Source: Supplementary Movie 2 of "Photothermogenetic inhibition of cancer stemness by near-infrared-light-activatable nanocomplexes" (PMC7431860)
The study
The authors coat carbon nanohorns, which turn near-infrared light into heat, with PEG and an antibody against TRPV2, a heat-sensitive calcium-permeable channel. They test what these particles (TRPV2–PCNH) and a 1064-nm laser do to cultured cancer cells and tumours with or without added TRPV2.

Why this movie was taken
It is one of a set of live recordings combining cells with or without TRPV2 transfection and with or without particles. Here the cells are human U2OS osteosarcoma cells, not transfected with TRPV2 (endogenous TRPV2 is reported as nearly absent), kept with TRPV2–PCNH (100 µg/ml) for 24 h, then loaded for 30 min with the calcium indicator Fluo-8 (green, brighter when calcium rises). For this experiment the paper gives a 1-s laser exposure at 0.7 W, about 97 mW per square mm, on a fluorescence microscope. Single green panel. The two frames checked show no clock, scale bar or laser-spot mark; the frame interval and the moment of the laser pulse are not given.

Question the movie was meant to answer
Does the calcium signal in these cells change or not when the laser is applied, and if so when and where?

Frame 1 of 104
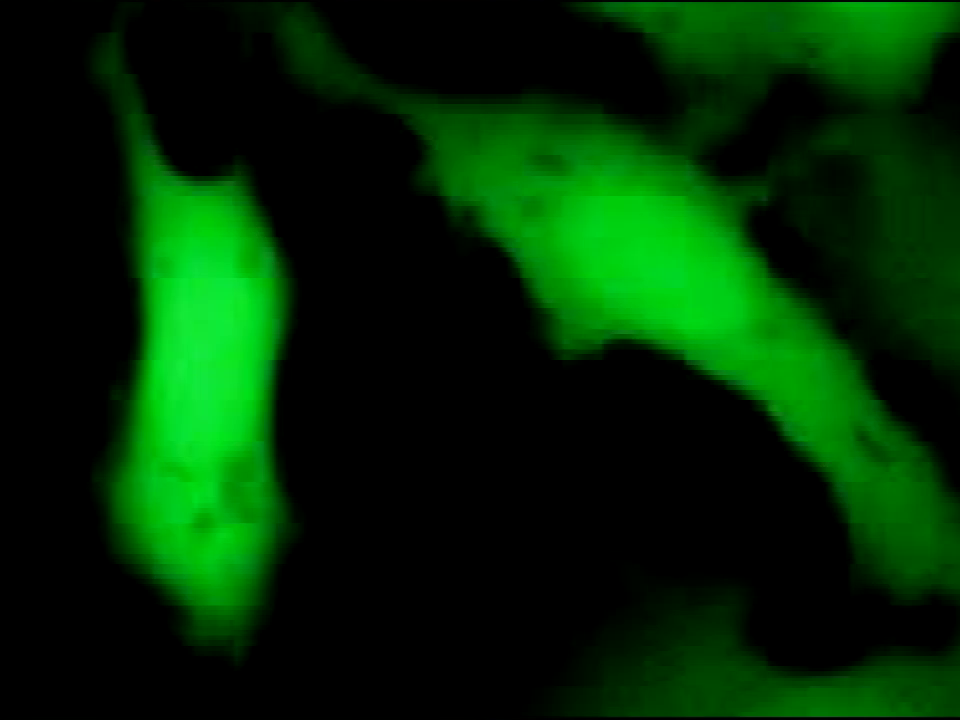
These U2OS osteosarcoma cells appear to be in a baseline state, though the laser's timing is not marked, so I treat this frame as a starting reference. Such cells normally hold cytosolic calcium near 100 nM, about ten-thousandfold below the medium, by pumping it out through the plasma membrane and into the endoplasmic reticulum. Opening a calcium-permeable channel such as TRPV2 would let calcium flood in, and Fluo-8 would brighten as it bound it. Here the particles can supply heat and the antibody, but the cells have almost no TRPV2 to open. The movie therefore asks whether heating alone, through other channels, store release or membrane damage, can raise calcium.

Two elongated, spread cells retain Fluo-8 out to their thin processes, which argues that their membranes are intact. Both are brightest in the central body, probably because the cell is thickest around the nucleus, so this gradient need not mean locally high calcium. Neighbours differ severalfold in brightness; with a single-wavelength dye, uneven loading, thickness or focus could explain that as well as resting calcium. Small dim patches in the cytoplasm are probably dye-excluding vesicles or vacuoles, perhaps some holding internalised nanohorns, which this channel cannot identify. Only each cell's change from its own baseline will be informative.

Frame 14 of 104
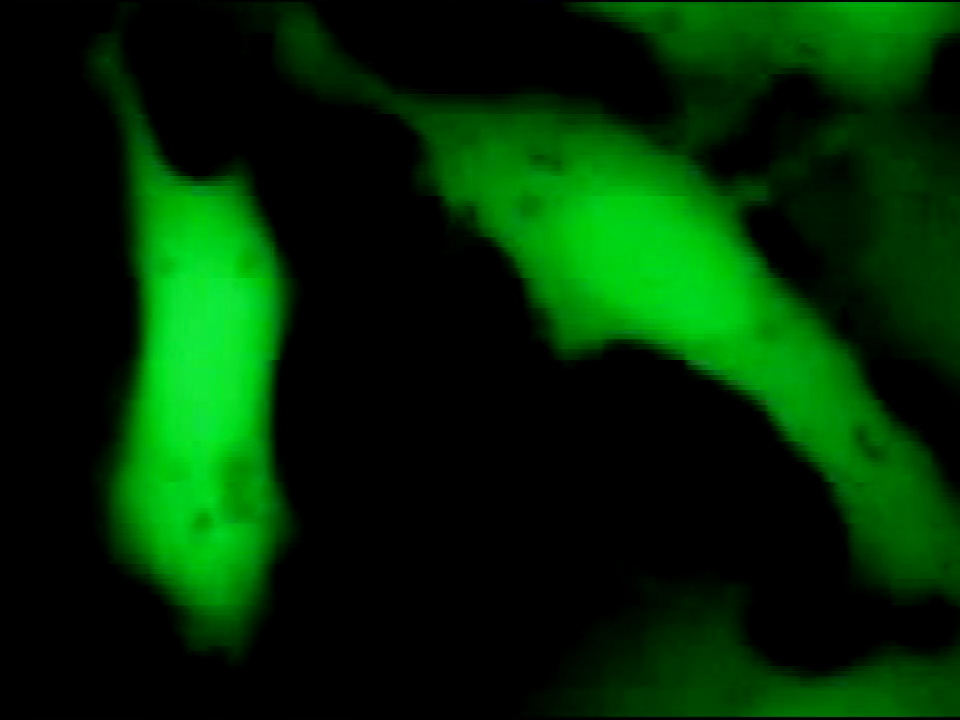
These cells are holding cytosolic calcium steady: each keeps its own Fluo-8 brightness from body to processes, with no flash, wave or local hotspot beyond frame-to-frame flicker. Calcium leaking in is presumably being matched by the pumps that export or store it. None of the cells shows a spontaneous calcium spike, so a later rise would stand out against a quiet background. The signal also does not fade noticeably, which argues against appreciable dye leakage or bleaching so far.

Outlines and processes stay put, with no blebbing or retraction to suggest heat damage. A few of the dim patches change shape slightly, most clearly in the long arm of the diagonal cell, which would fit mobile vesicles, though image compression makes this uncertain.

This stability cannot yet count as resistance to heating, because the laser may not have fired. It does show that 24 h with the particles has not left these cells with visibly unstable calcium.

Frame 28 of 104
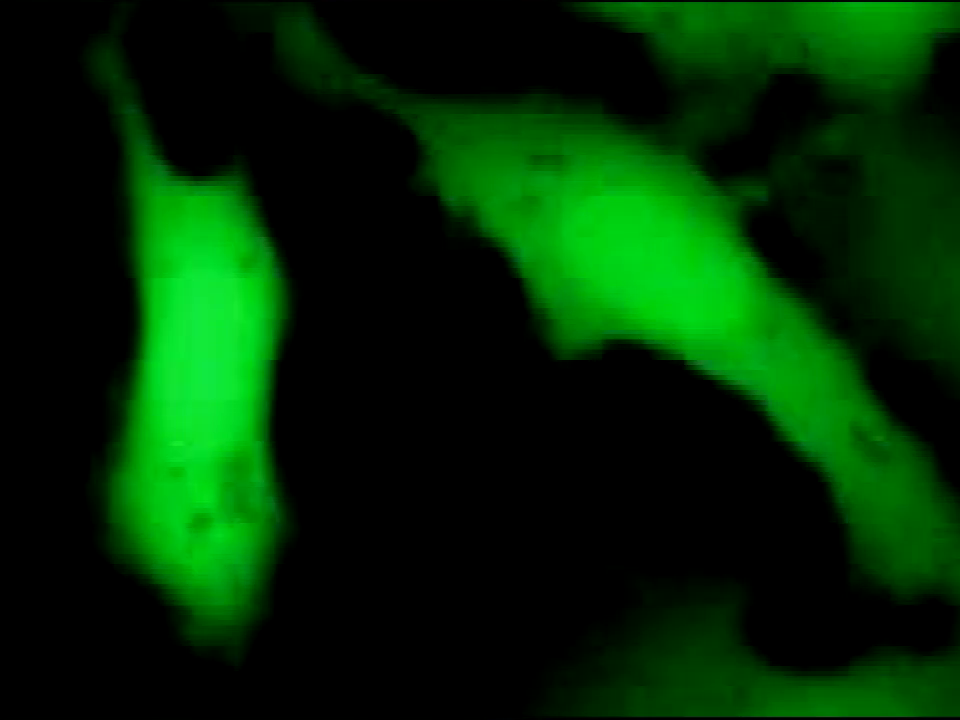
The cells are still holding their calcium at its starting level, with no rise, spike or travelling wave in any of them. The cytoplasm of the two spread cells is level with frame 1 to within about 1%, so neither bleaching nor dye loss has eroded the signal, and each cell still has a steady baseline against which a response could be judged.

In the diagonal cell the brightest region is a fairly distinct oval, probably the nucleus, and its contrast with the cytoplasm is the same as at the start. This refines my first note: besides thickness, dye inside the nucleus may contribute, since small indicators pass through nuclear pores, often fluoresce more strongly there, and meet no organelles that exclude them. The oval is steady, so it is not a nuclear calcium signal.

Cell edges and processes remain in place, giving no sign of membrane damage. With the pulse still unmarked, this extends the quiet record without showing whether the cells have been heated.

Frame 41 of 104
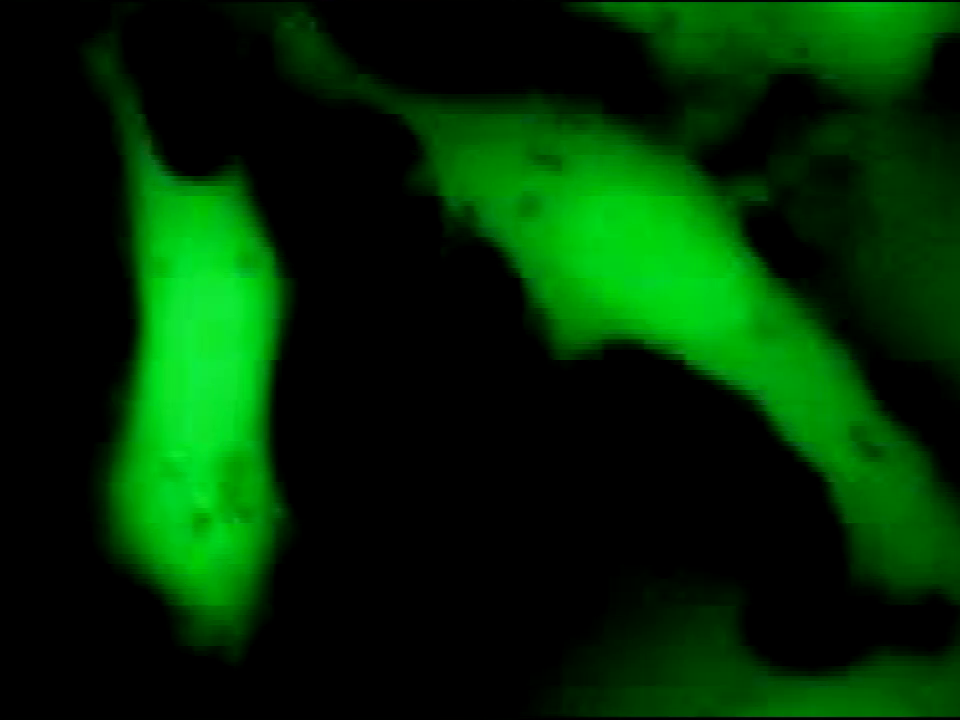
The cells still hold their resting calcium: no cell shows a calcium-sized Fluo-8 rise, and no local rise starts at a cell edge or spreads inward. All the cells look about 1% brighter at the end of this stretch than earlier. That is far below what calcium entry should produce, and because it appears everywhere together rather than at one membrane or in one cell, it is better read as drift in the recording.

The signal has not faded since the start, so dye is neither leaking nor bleaching appreciably and the cytosol remains a stable reporter.

The dye-excluding patches stay in roughly the same places while their outlines vary, so these are probably persistent vesicles or vacuoles that move little; my earlier hint of mobility remains weak. Processes stay extended and no blebs appear, so there is no visible sign of injury. Nothing here looks like a heating pulse or a response to one.

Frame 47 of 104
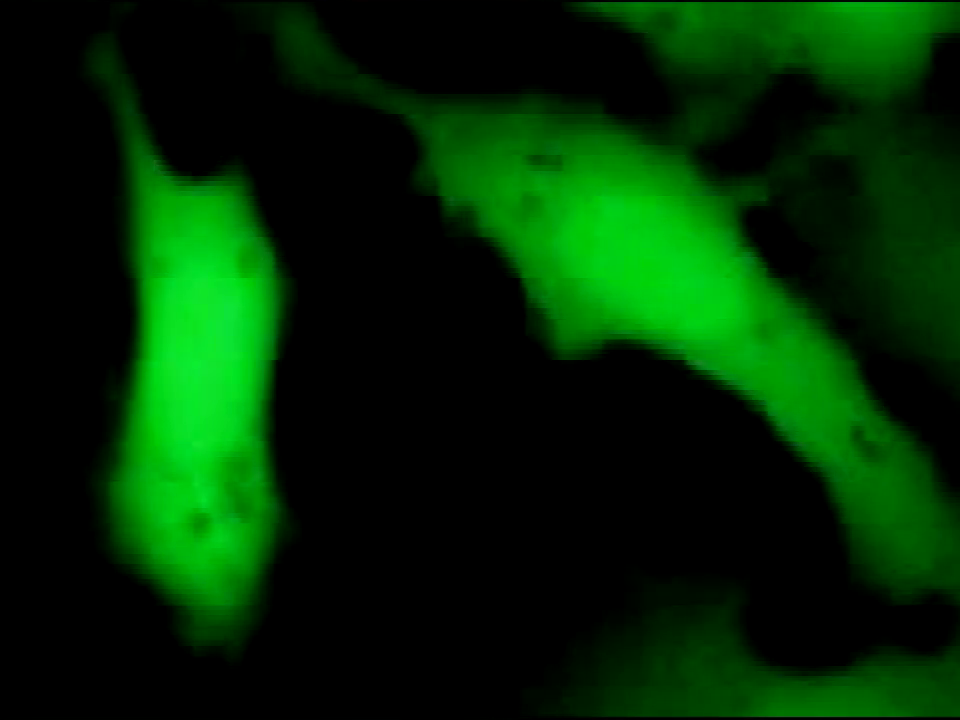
All the cells now dim together, and this is probably the laser heating them. Fluo-8 starts to fall at frame 43 and by frame 47 has lost about 4–7% in the cytoplasm of both spread cells and in the dim neighbours, and about 2–3% in the brightest centres, where the display is compressed. There is no starting point and no spread from cell to cell.

A drop shared by separate cells within a few frames points to the dye or the optics more than to calcium handling. Warming makes indicators of this type fluoresce less: Fluo-4 at full calcium loses about 15% between 22 and 37 °C (PMC9371657). In the same paper's laser-only recording, U2OS cells without particles also dim abruptly, by about 1–2%. Faster calcium pumping in warm cells could contribute, but should not switch in so uniformly. Heat also raises the calcium affinity of Fluo-4, which would partly offset its dimming.

No cell shows a rise on top of the dip. Edges, thin processes and dye-excluding patches stay in place and remain as sharp as before, so a gross focus jump or heat-driven retraction is unlikely.

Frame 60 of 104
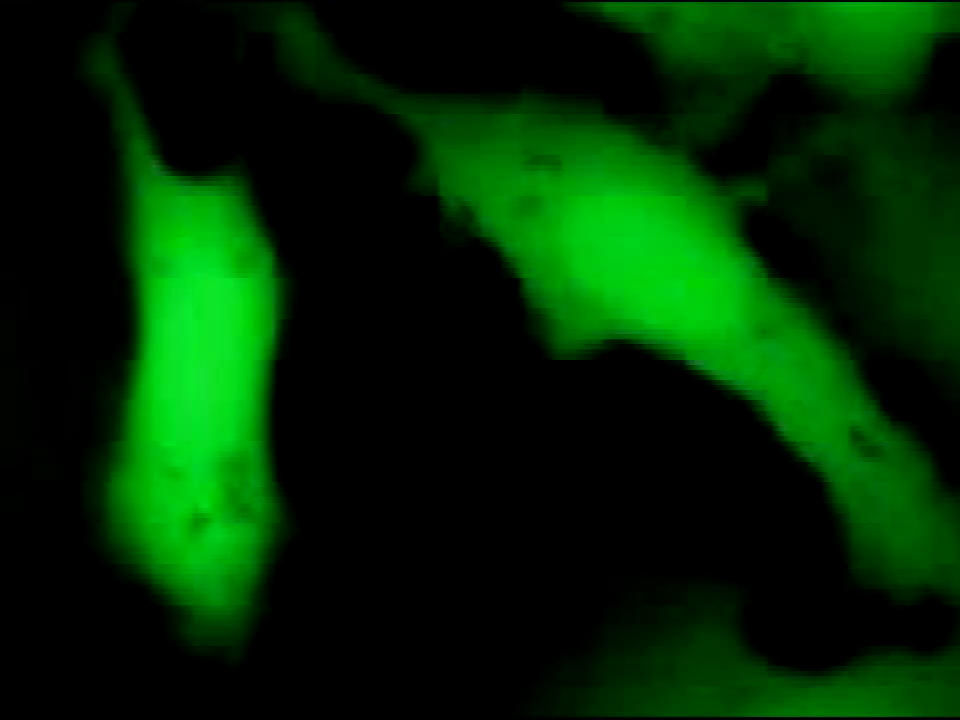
The cells stay dimmed throughout this stretch, as expected if the laser is still on and holding them at a higher temperature. After the initial fall, Fluo-8 settles on a nearly flat level in every cell, about 4–6% below where it was outside the brightest centres. Bleaching or dye loss would not produce a sudden step followed by a plateau.

No calcium rise climbs out of this plateau: there is no flash, edge hotspot or spreading wave. In the same paper's recording of TRPV2-transfected cells with these particles, a similar dimming begins abruptly and one cell's Fluo-8 starts climbing within roughly ten frames, steadily through the low period. These untransfected cells have been low for longer than that without any such climb, so if they are being heated, too few calcium routes are opening to overwhelm the pumps.

The diagonal cell's oval, probably the nucleus, has dimmed less than its cytoplasm, but brighter regions dim less in every cell, so display compression is the likely reason. The thin processes stay extended and no blebs form.

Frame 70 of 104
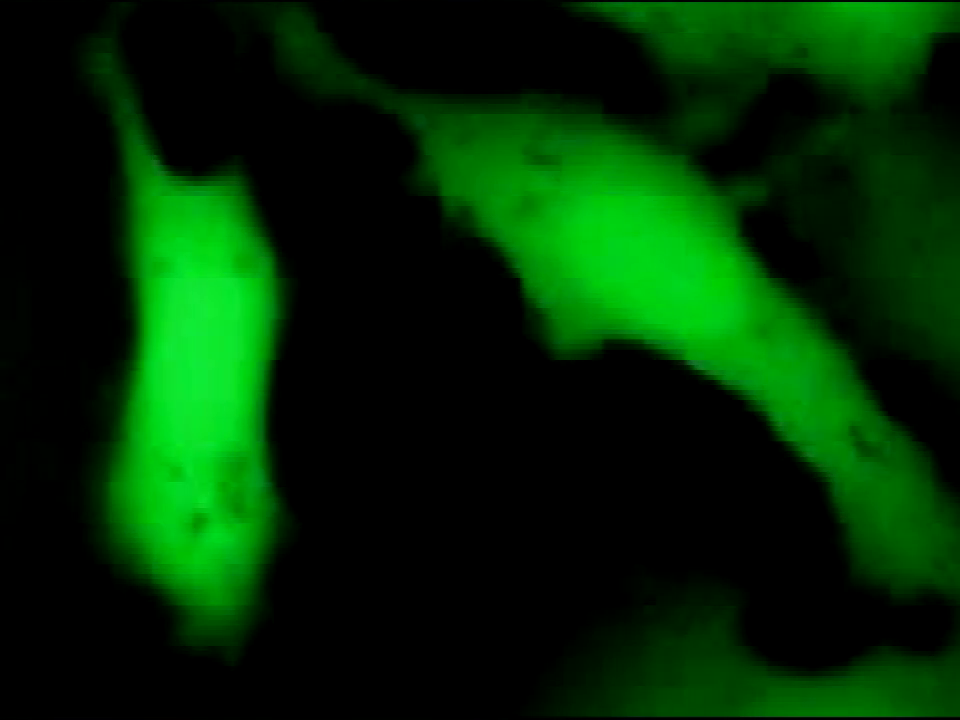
The cells recover their brightness together, probably because the laser has switched off and they are cooling. Fluo-8 steps up from frame 67, and by frame 70 the upright cell's body is back at its earlier level and the other cells have regained most of what they lost. The low period therefore lasted from frame 43 to frame 66, about 24 frames.

This quick, shared return argues that the dip was mainly thermal dimming of the dye. Extruded calcium or lost dye would not be replaced in every cell within four frames. If the low period is the stated 1-s exposure, these frames run at about 24 per second, though no clock confirms it.

The recovery is not itself a calcium signal, since the bodies of the cells stop at about their former level. One exception is small: the upright cell's thin process comes back roughly 10–15% brighter than before the dip and slightly wider. A weak local calcium rise is possible there, but a change in its thickness or position would explain it as well. The upright cell's centre is compressed near the top of the display range, so a modest rise there could be hidden. No blebs or retraction appear.

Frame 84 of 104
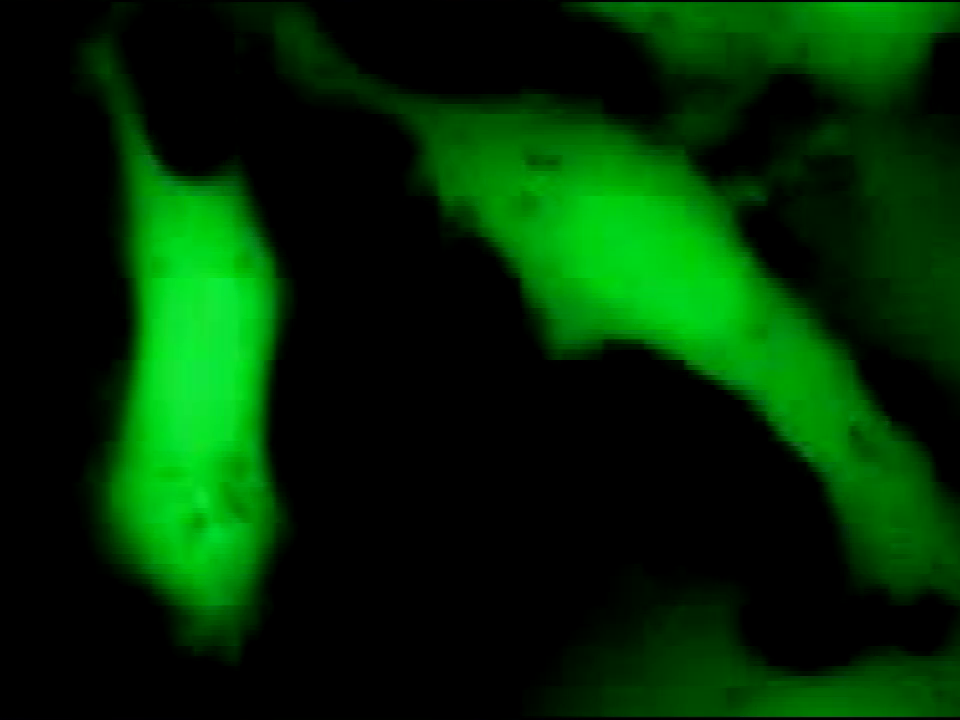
The cells hold cytosolic calcium at rest after the presumed pulse: the diagonal cell finishes its return to within about 1% of its earlier level, and no signal spreads from an edge or from the probable nucleus. In HeLa and WI-38 cells, cooling after a heat pulse can trigger a burst of calcium release from the endoplasmic reticulum (work cited in PMC9371657). No cell shows such a burst here.

Fluo-8 half-saturates at about 0.4 µM calcium (PMC4078004), so a rise from rest towards 1 µM should brighten a cell severalfold. The dim neighbours have ample room to show that, yet they come back only to about their former level. A small rise could still be missed, and the upright cell's thin process stays slightly brighter than before the dip without spreading into its body.

The diagonal cell's short side projection toward the dim neighbour and the long processes stay in place without blebbing, suggesting that membrane and cytoskeleton are not visibly disturbed. The dye-excluding patches sharpen and blur without clearly moving, probably from compression.

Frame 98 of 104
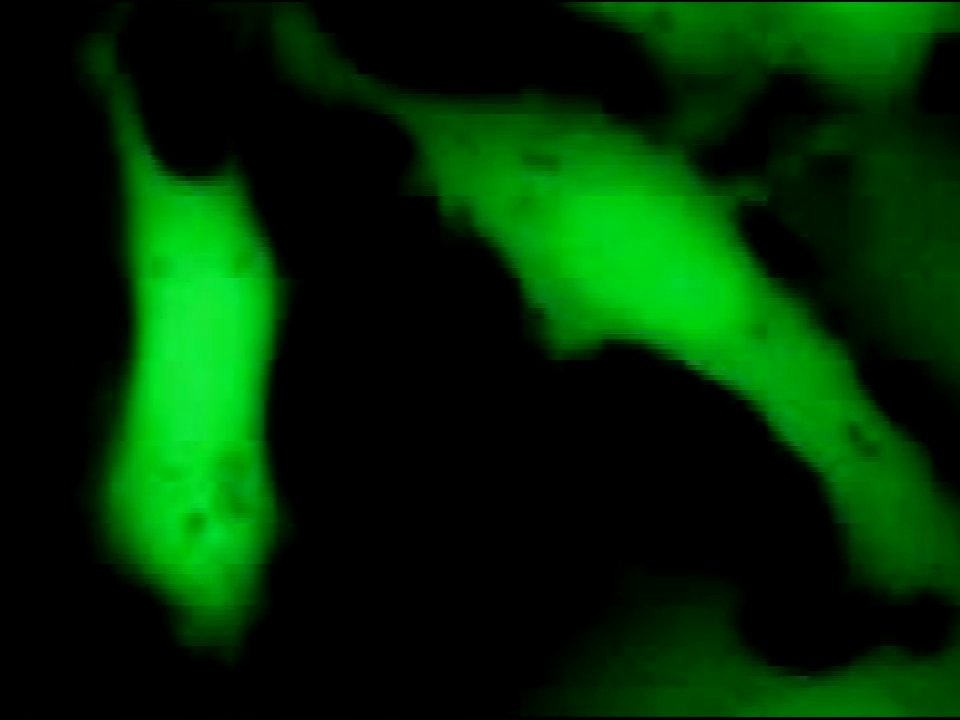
The cells still hold cytosolic calcium at rest. Neither the bodies of the two spread cells nor the dim neighbours show a Fluo-8 rise that could be calcium entry, and the diagonal cell's cytoplasm is level. Processes and edges stay in place without blebs.

About 30 frames have now passed since the shared dip ended. If that dip was the laser heating the cells, then heating drove no lasting entry through other channels, store release or membrane leak large enough to detect, either while they were warm or since. Near-absent TRPV2 would explain this in two ways: there is little channel to open, and little target for the antibody to hold nanohorns at the membrane, so heating at the membrane itself may also be weaker. This movie cannot separate them, because the dip reports that the dye was affected throughout the cell but not how hot the membrane became.

If 24 frames correspond to the 1-s exposure, only a little over a second of cooling has been followed, so a slower response could still come later.

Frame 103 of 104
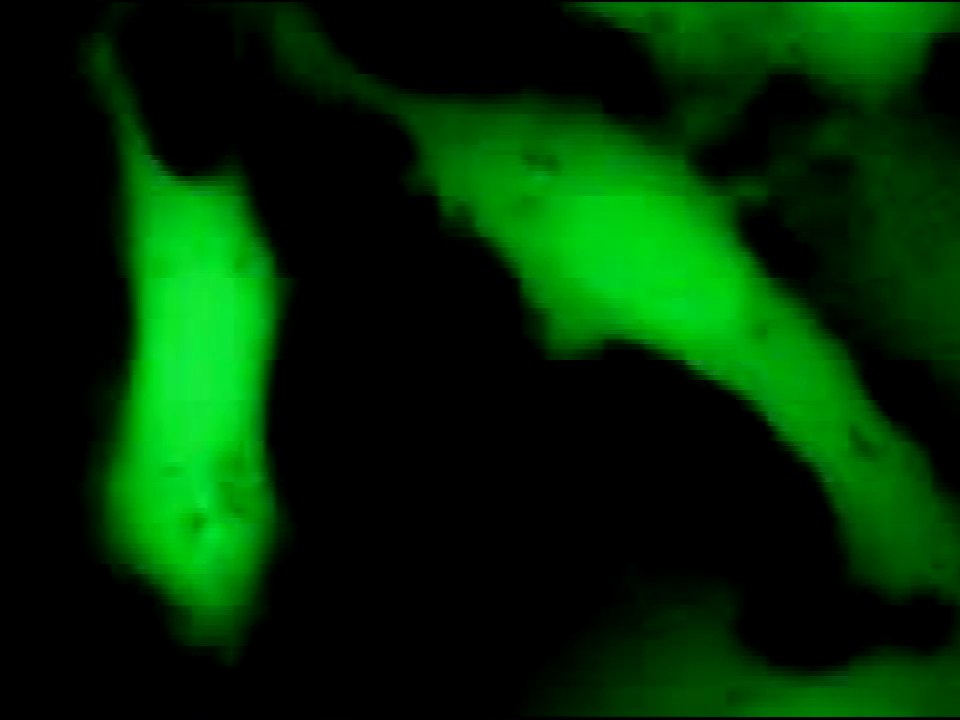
The cells end the recording with cytosolic calcium at rest. The faint last-moment brightening, about 1–3%, arrives in all cells in a single frame and is probably a video step, not calcium. No large calcium response is visible at any time in these cells: the only clear change was the shared, reversible dimming of frames 43–66.

That dimming is the likely mark of the laser. The particles and medium warmed enough to dim the dye, but too few calcium routes opened, or opened too briefly, to overwhelm the pumps. Retained dye, extended processes and the absence of blebs also argue against gross membrane rupture within this recording, though not against later injury. The slight extra brightness left in the upright cell's thin process is too small and local to decide on.

This fits a need for TRPV2. In the same paper's recording of transfected cells given the particles, one cell rises strongly while a neighbour only dims and recovers like these, so the dye can report a response in this setup but transfected cells do not all give one. No calcium stimulus is applied here to test these particular cells, and the brightest centre may hide a modest rise.

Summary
Resting cells keep cytosolic calcium near 100 nM by pumping it out through the plasma membrane and into the endoplasmic reticulum. Calcium entry or store release that outpaced these pumps would brighten Fluo-8. Here the nanohorns could supply heat under the laser, but untransfected U2OS cells have almost no TRPV2 to open.

From frame 1 to frame 42 all the cells held a steady signal. At frame 43 they began to dim together, by frame 47 they had lost about 4–7% outside the brightest centres, and they stayed on a flat low level until frame 66. From frame 67 they recovered, most of the way by frame 70. The shared onset, plateau and quick return fit warming of the dye during the laser exposure better than a fall in calcium, bleaching or dye loss. No cell body showed a spike, wave or sustained rise during the dip or in the remaining frames. All cells retained dye, kept their processes and formed no blebs, so gross membrane damage is unlikely within this recording.

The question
The calcium signal does not rise visibly, but the fluorescence does change: every cell dims reversibly at frames 43–66. This dip probably marks the pulse, although nothing in the frames labels it. The paper's other U2OS recordings support that reading. Without particles, cells dim about 1–3% in steps of similar length. In TRPV2-transfected cells with particles, the dip also lasts about 24 frames, and one cell's calcium starts climbing during it while a neighbour only dims by 4–5% and recovers. The untransfected cells here behave like that neighbour.

If the dip is the stated 1-s exposure, the recording lasts about 4 s and follows the cells for only about 1.6 s afterwards, so a later response is not excluded. A modest rise in the brightest, display-compressed centre could also be missed. The result fits a need for TRPV2, but attributing it to the channel needs many cells in each condition, since even one transfected cell did not respond.

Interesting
The dip seems larger with particles (about 4% here) than in the recordings without them (about 1–3%), which could mean that nanohorns add heat to what the laser gives the medium. Low confidence, because few cells were filmed and the display is not calibrated. A temperature-sensitive dye, or a calcium-insensitive dye under the same laser, would test both the size of the heating and whether the dip is thermal.

The upright cell's thin process returns about 10–15% brighter and slightly wider after the dip and stays so, while its body returns to its former level. It may be a weak local calcium rise, or a change in thickness or position. Low confidence; a ratiometric dye would separate them.

The diagonal cell keeps a brighter oval centre throughout. It is probably the nucleus, where Fluo-8 may fluoresce more strongly, although cell thickness could contribute; a true calcium gradient is unlikely. Moderate confidence. A nuclear stain and confocal sections would test this.

Dye-excluding patches persist, clustered near one end of the upright cell and scattered in the diagonal cell. They could be vacuoles or endosomes holding internalised nanohorns. Dark patches also appear in the recordings without particles, so nanohorns are not needed to explain them. Lysosome staining, labelled nanohorns or electron microscopy would help.

